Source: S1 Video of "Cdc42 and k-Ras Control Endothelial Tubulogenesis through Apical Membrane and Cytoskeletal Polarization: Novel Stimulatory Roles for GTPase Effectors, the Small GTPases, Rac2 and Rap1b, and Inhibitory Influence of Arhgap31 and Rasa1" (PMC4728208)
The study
The authors culture human umbilical vein endothelial cells (HUVEC) in 3D collagen gels, an in vitro model of blood vessel formation. They use siRNA to lower small GTPases, their effectors or their negative regulators, and test how this affects lumen and tube formation.

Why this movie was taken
It is a control. Cells received a non-targeting control siRNA and serve as the reference for movies of cells with specific genes knocked down. They were suspended singly in collagen type I with added growth factors (SCF, IL-3, SDF-1α, FGF-2) in serum-free medium. Single panel, greyscale transmitted light, 20X objective, no fluorescent marker. The gel is thick, so some cells are out of focus. Filmed over 72 h; playback 7.7 frames/s. No clock or scale bar is visible in the two frames checked. The file holds many repeated frames (about 427 distinct of 1705), so about 10 min per distinct frame if evenly spaced (our estimate).

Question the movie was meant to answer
How do control endothelial cells behave in 3D collagen over 72 h, in shape, movement, internal structures and contacts with each other?

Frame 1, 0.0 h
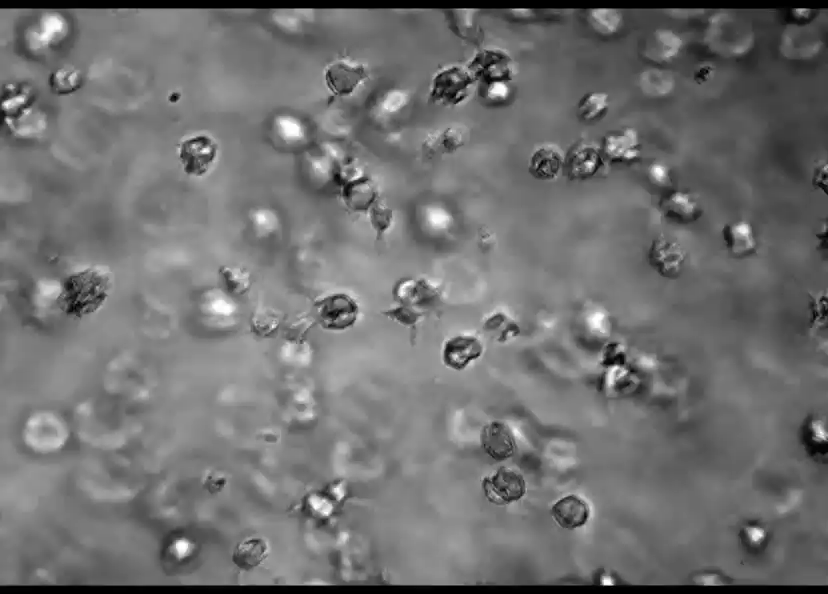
Human umbilical vein endothelial cells sit singly or in small groups inside a collagen I gel, cut off from the flat monolayer they form in a vessel. In related 3D cultures, such cells bind collagen mainly through the integrin α2β1. Cdc42 and Rac1, with kinases such as Pak, then drive pinocytic vacuoles to fuse into a lumen, while the membrane-anchored protease MT1-MMP clears collagen to make room for tubes. RhoA-driven contractility tends to oppose this, and the growth factors supply survival and morphogenic signals. Because the control siRNA should leave these GTPases intact, this movie sets the baseline for the knockdowns.

The cells are at an early stage: most are still rounded, as expected soon after suspension, and no multicellular tube is visible. Some have begun to engage the matrix, since a few extend short, pointed processes into the collagen and others bear fine spikes around their edge. Several in-focus cells hold pale, dark-rimmed compartments, probably early vacuoles, although transmitted light alone cannot separate these from the nucleus or surface folds. A few cells lie in short rows or clusters, but cells at different depths overlap, so apparent contacts may not be real junctions.

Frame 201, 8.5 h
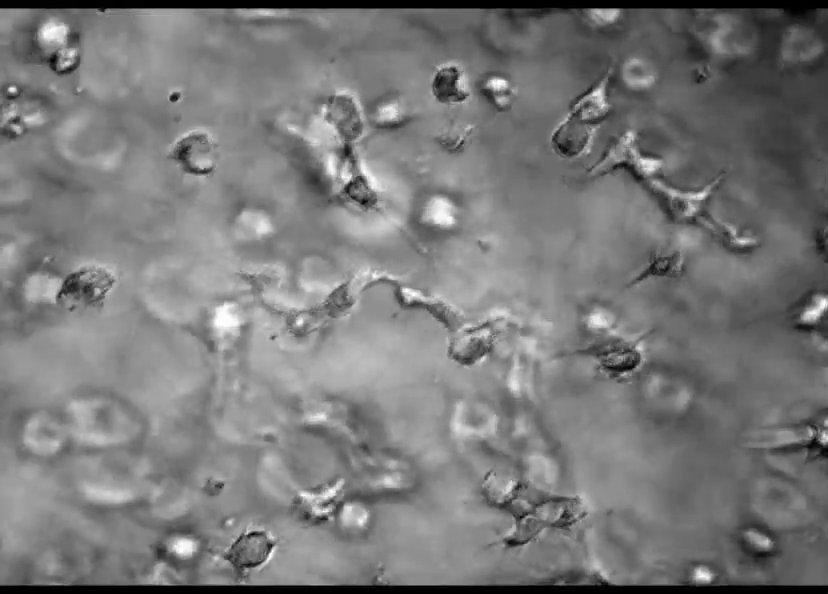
The endothelial cells are switching from isolated, rounded cells to multicellular cords. They first send thin processes into the collagen, then elongate and meet neighbours, mostly from about 3 h on. The row of rounded cells becomes a spiky, branched chain, three separate cells gather into a cluster, and in mid-field a cell reaches across a gap after about 7 h to complete a curved cord. Actin-driven protrusion, gripping collagen through integrins, probably powers this. Cells pulling on shared fibres may also guide them together, and VE-cadherin junctions could stabilise the contacts, though neither is visible here.

Protrusion is reversible: one cell withdraws a long pointed process and rounds up again, perhaps by actomyosin contraction. Which GTPase acts cannot be read from this movie. In the same study's other recordings, cells with lowered Cdc42 still extend and withdraw processes, and cells with lowered RhoA still thin and break links, so neither is clearly indispensable for these movements. Other cells stay round, so the response is asynchronous. No continuous lumen is evident. Several compartments I called probable early vacuoles faded as their cells spread, which weakens that reading.

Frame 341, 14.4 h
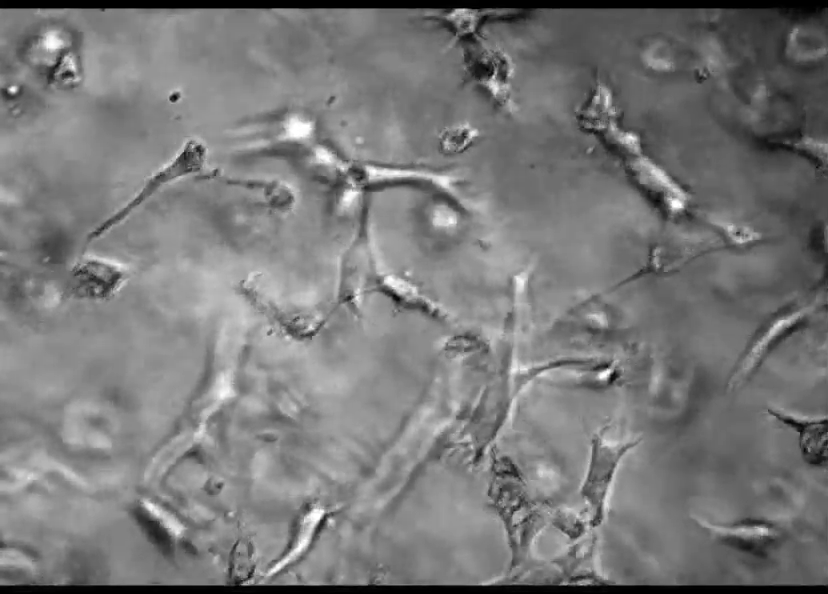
The endothelial cells are now linking their short cords into a branched network, testing and remaking contacts as they go. The curved mid-field cord I called complete was not stable: its right-hand cell let go and rounded its tip by 9.4 h, then re-extended and met its neighbour by about 11.7 h, and that link has thinned again. Meanwhile the cluster above sent out processes from about 10 h. One reached the cord as a thin thread by about 10.5-10.9 h and widened, but its upper end let go of the cluster by 11.7 h and curled into a free hook. The link was remade by about 13.2 h, and by 14.4 h it is a thin stalk with a fanned foot, suggesting tension between adhesions. A first contact is therefore a trial that either end can break.

Elsewhere, the chain has absorbed its upper neighbours and lost side spikes, and a single cell has bridged to its end. Actomyosin contraction may both retract failed processes and straighten the linked cords. The lower clump has opened into a mesh.

Broad, pale-centred strands have become prominent deeper in the gel. They could be early tubes or collagen tunnels, but defocused solid cords would look similar, so a lumen remains unproven.

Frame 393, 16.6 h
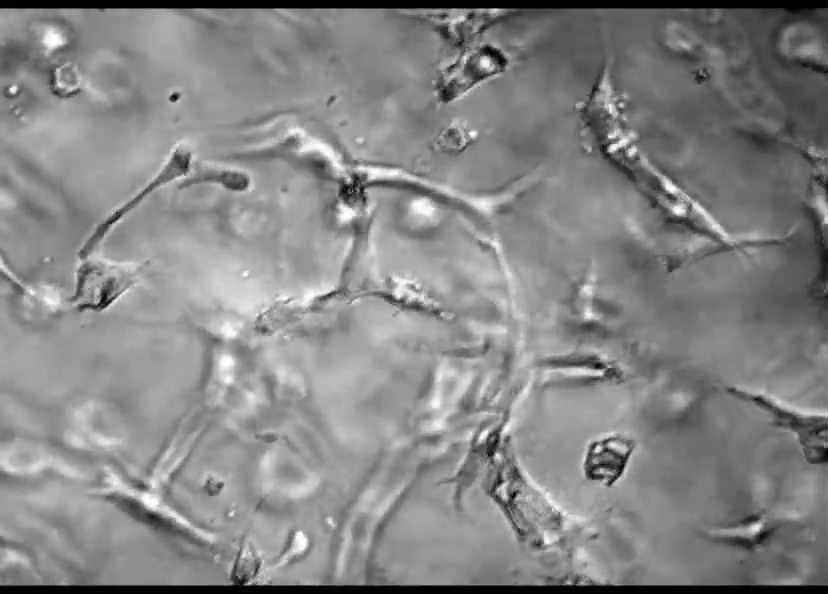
The endothelial cells are joining separate cords into a longer network and withdrawing side branches. The upper cluster's right arm and a process rising from the lower clump grew toward each other, met at about 15.5-15.8 h and now form one continuous arc, with a new side sprout at the bend. Below the cluster, the fanned foot lost its spikes as its two neighbours drew into line, leaving a three-way junction. Its straight edges suggest actomyosin tension balanced by cell-cell and collagen adhesions.

Other links failed. The lower mesh was transient: one cell let go, rounded up by 15.5 h and stayed alone, while the rest condensed into a single cord. The cell bridging to the chain's end withdrew its long process.

That rounded cell and one in the upper chain now show large, sharp-edged compartments. These are better vacuole candidates than the early ones, though folded membrane remains possible. The deep central strand has lengthened with parallel edges, consistent with a tube, but it is still out of focus.

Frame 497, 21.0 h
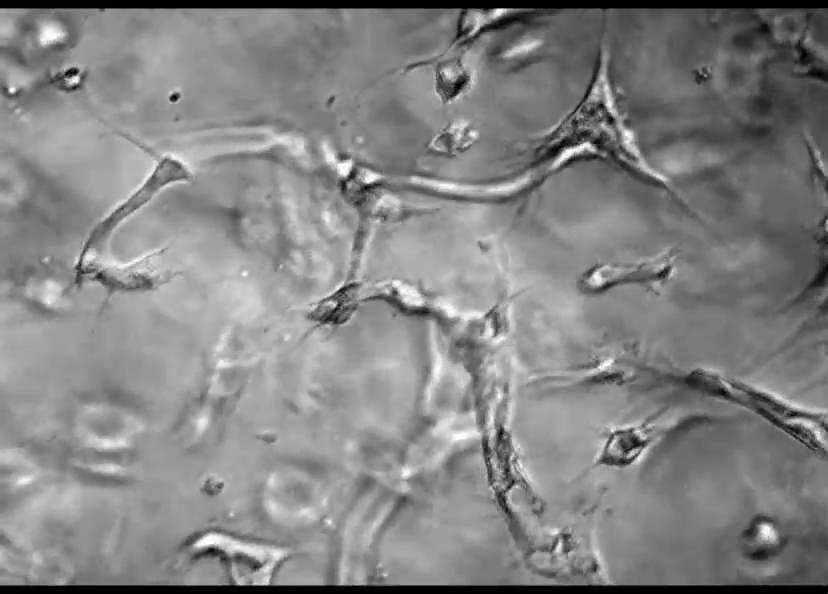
The endothelial cells are rerouting the network: a new link forms while an older one breaks. The arc I called continuous lasted only about 2 h. Its descending limb thinned from 17.3 h, while the sprout at its bend lengthened and reached the right-hand chain near 18.3 h. The lower clump's freed end pushed upward as a thick cell body and, by about 18.5 h, met the right arm of the three-way junction, which had grown down toward it, making one broad cord by 19 h. The same cells thus probably protrude at one end while they contract at the other. A faint trace of the lost limb may be remodelled collagen or a retraction fibre.

The chain has condensed into a three-pointed body with concave edges, suggesting it bears tension from the new link. At lower left, a long cord pulled in its trailing end after 19.5 h.

The solitary rounded cell now sends out processes as its compartments become less distinct, weakening the vacuole reading. The deep parallel-edged strand persists, but a lumen remains unproven.

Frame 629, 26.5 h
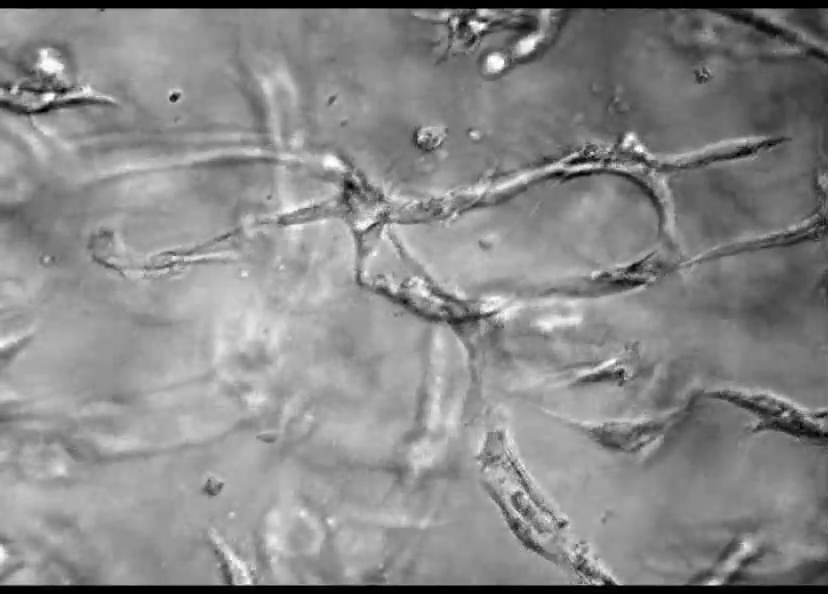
The endothelial cells are now closing their branched cords into loops, the basic mesh of a capillary-like network. The three-pointed body withdrew its upper arm by about 22.4 h and extended its lower right one to a lone cell, which a cord from the right also joined by about 24 h. On the left, the central junction's stalk to the lower cluster thinned to a thread from 21.8 h. A second, diagonal process appeared between the same partners by about 23 h and became the loop's left side, and the old stalk thickened again from 25 h. By about 25.6 h a thin process linked the lone cell to the lower cluster, enclosing collagen on all sides. The loop's smooth, curved inner edge fits cells sharing tension through junctions, though neither tension nor VE-cadherin is visible here.

The hooked cell at left shows polarity switching: it let go of its neighbour at one end by 21.9 h, then extended the other to the central junction by about 24.7 h.

The broad descending cord thinned to a faint stalk, leaving a blunt lower segment with large compartments, possible vacuoles. The deep parallel-edged strand is no longer recognisable, which weakens the stable-tube reading, although it may have left focus.

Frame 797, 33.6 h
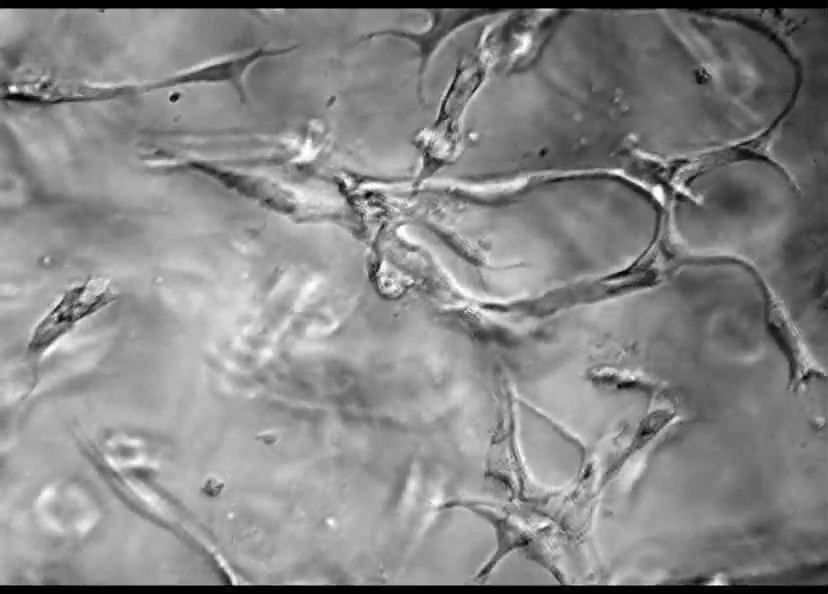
The endothelial cells are keeping one loop while remaking most cords around it. Its right rim stays smooth, and the lower rim, blurred and possibly thinned near 28-29 h, is continuous again by 30 h. The central junction sends a fine-tipped sprout into the enclosed space from about 31 h, a reminder that this is probably a collagen-filled mesh opening, not a lumen.

The descending cord, reduced to a faint stalk at 26.5 h, reconnected by 27.7 h, then thinned again by 33.6 h. Meanwhile the lower-right cells reached its lower segment around 30 h as their link to right-hand neighbours thinned to a thread and vanished, leaving a star-shaped clump beside a new small loop. The hooked cell's tail also thinned and broke after 30 h, leaving it compact and alone. Protrusion at one end of a cell and contraction at the other would produce these swaps, although neither force is imaged.

The loop's upper-right arm joined a long arc by about 30 h, and a cord from a second cluster at the top of the field, passing a small rounded body, now nears the loop's upper rim.

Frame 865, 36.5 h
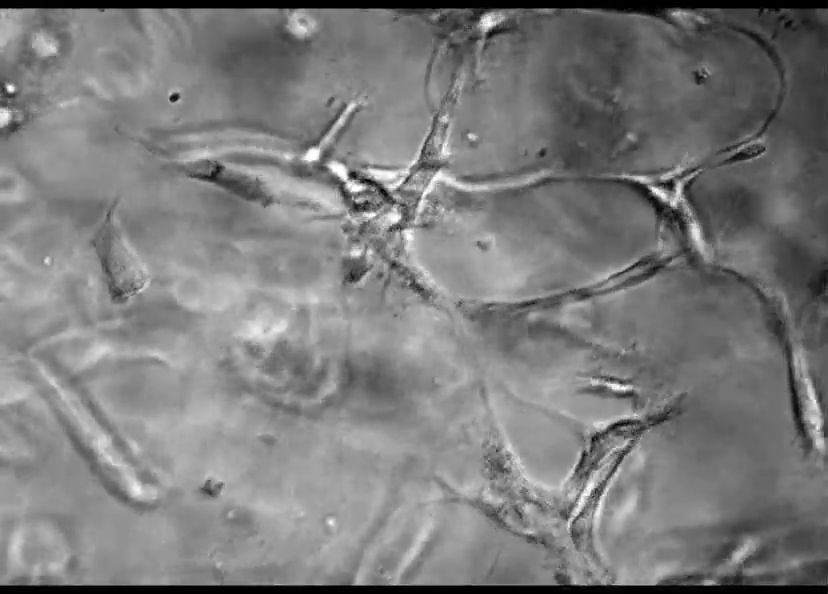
The endothelial cells outline a second mesh opening while pruning links that fail. The cord descending from the top cluster touches the loop's upper rim by about 34.1 h. It then broadens and merges with the central junction by 36.0-36.5 h, so cord, rim and long arc now surround another patch of collagen whose far side runs along the edge of the field. The rim between them nearly fails: near 35.2-35.4 h its right-hand cell tapers to a point and only a faint strand bridges the gap, then the two sides rejoin by 35.6 h as one smooth band. Round compartments in the new cord near 35.1-35.5 h become less distinct as it turns smooth and even-walled. Vacuole fusion could do this, but so could simple stretching, and no lumen is proven.

At upper left, a long cell briefly bridges to the top cluster around 34.1-34.6 h. The link breaks by 35.0 h and its process shortens out of view, consistent with contraction under tension. The sprout inside the first loop extends a fine tip toward the lower rim, then withdraws by about 36.1 h, so the opening is not subdivided. A fine strand still joins loop to lower clump, whose side arms shorten.

The isolated hooked cell repeatedly reshapes and migrates toward the network, still alone.

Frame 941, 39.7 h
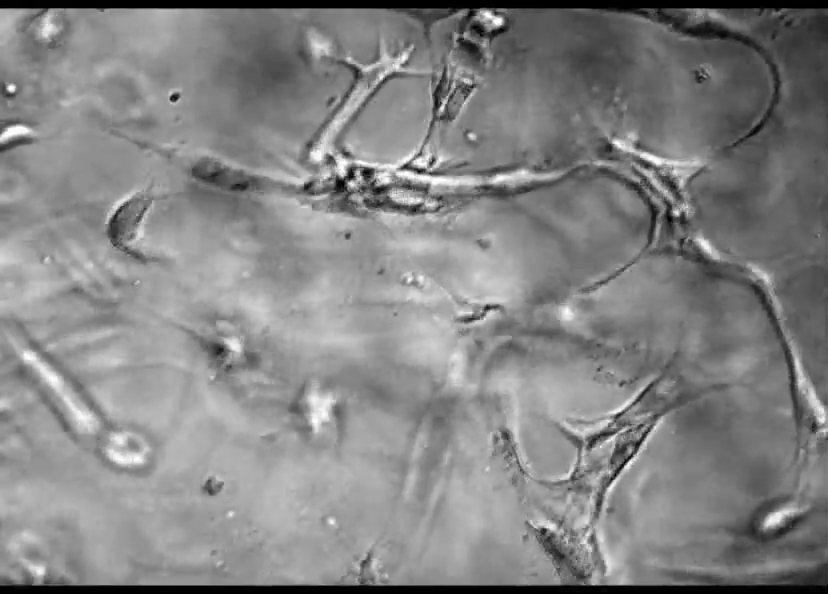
The endothelial cells are dismantling their first loop and consolidating the surviving path into a thicker cord. The central junction's lower side thins by 37.1 h, briefly sends a pointed foot downward, and by 38.1 h has lost its link to the lower rim. The strand to the lower clump goes by 38.7 h, and the rim then shrinks toward the right junction, leaving a small remnant behind. Release at one end followed by shortening fits a tension-bearing cord whose adhesions failed, probably with actomyosin contraction. The junction's cells meanwhile flatten into line with the upper rim, so this loop, though it lasted about 12 h, was not a permanent unit.

Above, a stubby sprout lengthens, branches at its tip from about 38.7 h and appears to touch the descending cord by 39.7 h, outlining a smaller opening. That cord has narrowed at its base and again shows large, sharp-edged compartments, so the earlier smoothing was not a lasting step toward a lumen. The long arc's link to the right junction thins from 37.8 h to a pointed tip, and from about 38.5 h little or no bridge is visible. The hooked cell, still alone, becomes a crescent.

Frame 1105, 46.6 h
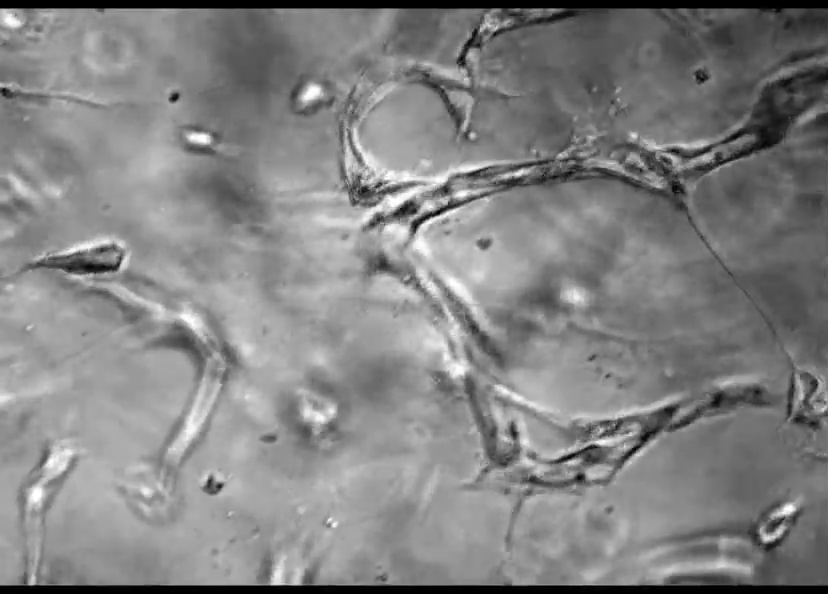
The endothelial cells are rebuilding a large mesh opening along a new route, so the earlier collapse was remodelling rather than network failure. By about 42 h a fine process spans the gap between the central junction and the cells above the lower clump. It is a straight thread at 43-44 h, then broadens quickly into a double-edged cord by 46.6 h. Cells probably crawl along this first bridge, perhaps over collagen altered by the old link. The paired edges could be a lumen, but also two cells lying side by side.

On the right, the descending cord lets go of its lower partner by 40.9 h. Its cell body then moves outward, leaving a long tether, while the lower clump's arm extends almost to it. The long arc recovers its link to the right junction: its tip touches again near 40.7-40.9 h as a fine thread, and the link thickens from 43 h as a cell body shifts along the arc.

The small upper ring opens as its descending cord withdraws by 43.2 h, but a cord from above meets its arch again by 46.6 h. The main cord's left cell loses its outer link and draws into the junction.

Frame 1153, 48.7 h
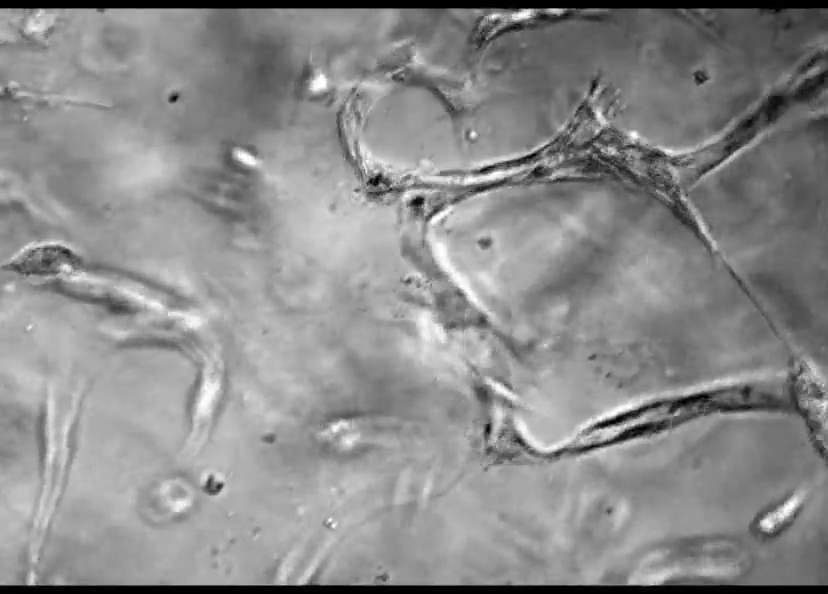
The endothelial cells are closing the large mesh opening on the right while its left bridge is being tested. The lower clump's arm meets the right-hand cell by about 47.0 h and joins smoothly by 47.7 h. Cell material then thickens the long tether from both ends, so a thread left by retraction becomes a track for reconnection.

The left bridge is weaker than its rapid broadening suggested. It thins and appears to part near 47.7 h as the lower limb draws down to the corner, then blurred cell bodies partly refill the gap by 48.7 h. The clump's small side opening has gone, leaving one smooth cord, and most of its side spikes have been withdrawn. This fits contraction aligning cells under tension, while the double edges still do not prove a lumen.

From 47.0 h the main cord raises a sprout that becomes a broad, spiky-tipped peak. The cord above the upper ring lets go by 47.0 h, touches again near 48.0-48.3 h, then thins.

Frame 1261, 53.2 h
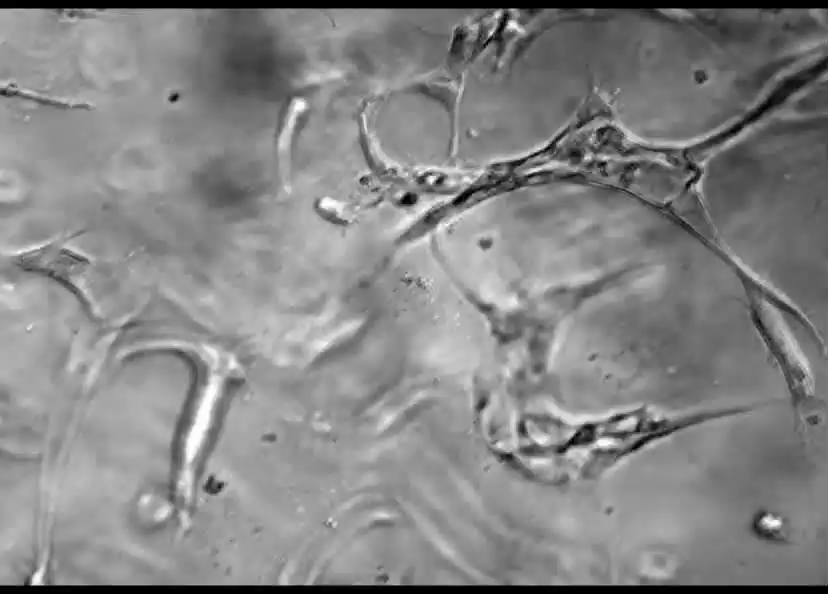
The endothelial cells are opening the large mesh again while closing the small upper ring. On the right, the cell body moves up the former tether between about 49.4 and 51.0 h, thickening it, and by 51.7-52.5 h it has parted from the lower cord. My note that the cells were closing this side described only a temporary link. The lower cord's freed end then tapers to a point as its cells draw back into a thick, compartment-filled cluster, consistent with actomyosin contraction after adhesion loss.

The left bridge refills by 50.2 h, but its upper limb thins to a thread after 51.7 h. Its cells gather lower down and branch into the opening from about 52.5 h. The main cord's peak stretches into a long sprout by 50.2-51.0 h, then retracts.

The ring's right limb grows down to the main cord by about 51.7 h and stays as a taut thread, joined above. The main junction broadens and acquires sharp-rimmed pale spaces by 53.2 h: possible vacuoles or lumen, or gaps between cells.

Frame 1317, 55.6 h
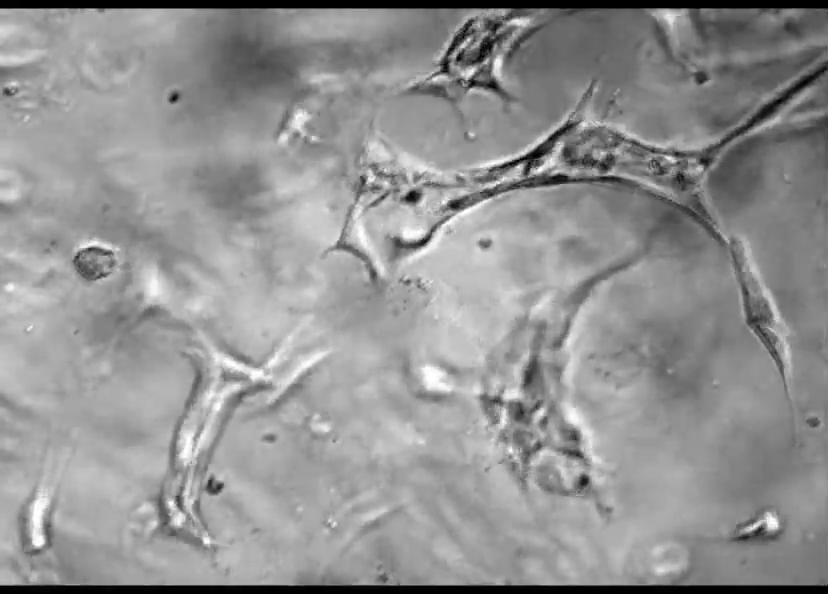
The endothelial cells are breaking long, thin links faster than they replace them. The upper ring's right limb lets go by 54.0 h and its left limb shortens soon after, so the closure I described was temporary. The lower cluster loses its right-hand taper by 54.8 h and the left bridge's upper thread by 55.2 h. It rounds up, then sends short processes downward by 55.6 h. Detachment followed by compaction fits adhesion loss with actomyosin contraction.

Protrusion continues: the bridge's new branch lengthens toward the right-hand cord, although defocus hides any contact. The main cord's left end extends a forked foot from about 54.4 h, while the adjoining strand withdraws its tip into a hook.

The main junction narrows and most of its pale spaces close, so they were not a lasting lumen. At lower left, a cord becomes Y-shaped with paired parallel edges, a better tube candidate but unproven, as its neighbour rounds up alone.

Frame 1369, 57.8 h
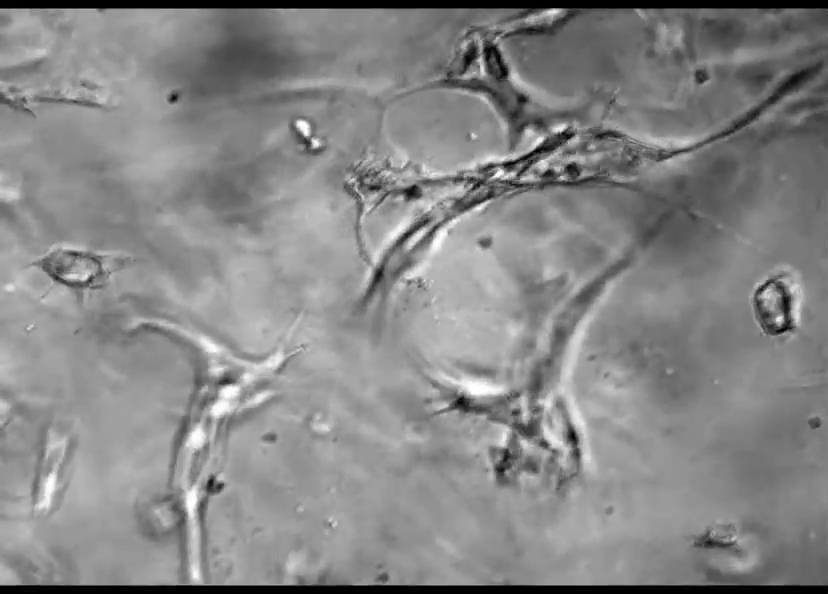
The endothelial cells are now swapping a failing link for new ones, so the net loss I described at 55.6 h has not continued. The right-hand cell's connection to the main cord thins to a thread by 56.3 h. The cell then compacts and rounds up alone, leaving a faint trace, which fits adhesion failure followed by contraction. Meanwhile the lower cluster's branch reaches the same junction by about 56.0 h and broadens, although defocus obscures the contact.

The upper cluster sends a limb to the main cord by about 56.7 h; it thickens within half an hour. A fine arc on the left recloses the small ring by 57.8 h. The hooked strand extends again, meets the left foot near 56.7 h and pushes past it as two strands, while the foot thins. The lower cluster turns a spiky process toward them.

At lower left, the Y-shaped cord is extending: its broad foot narrows into a stalk from 56.5 h that grows down out of view by about 57.2 h. The upper part keeps paired edges around bright, spindle-shaped spaces, so a tube remains possible, though two cells lying side by side would look the same. Its rounded neighbour sprouts processes again, so rounding there was not death.

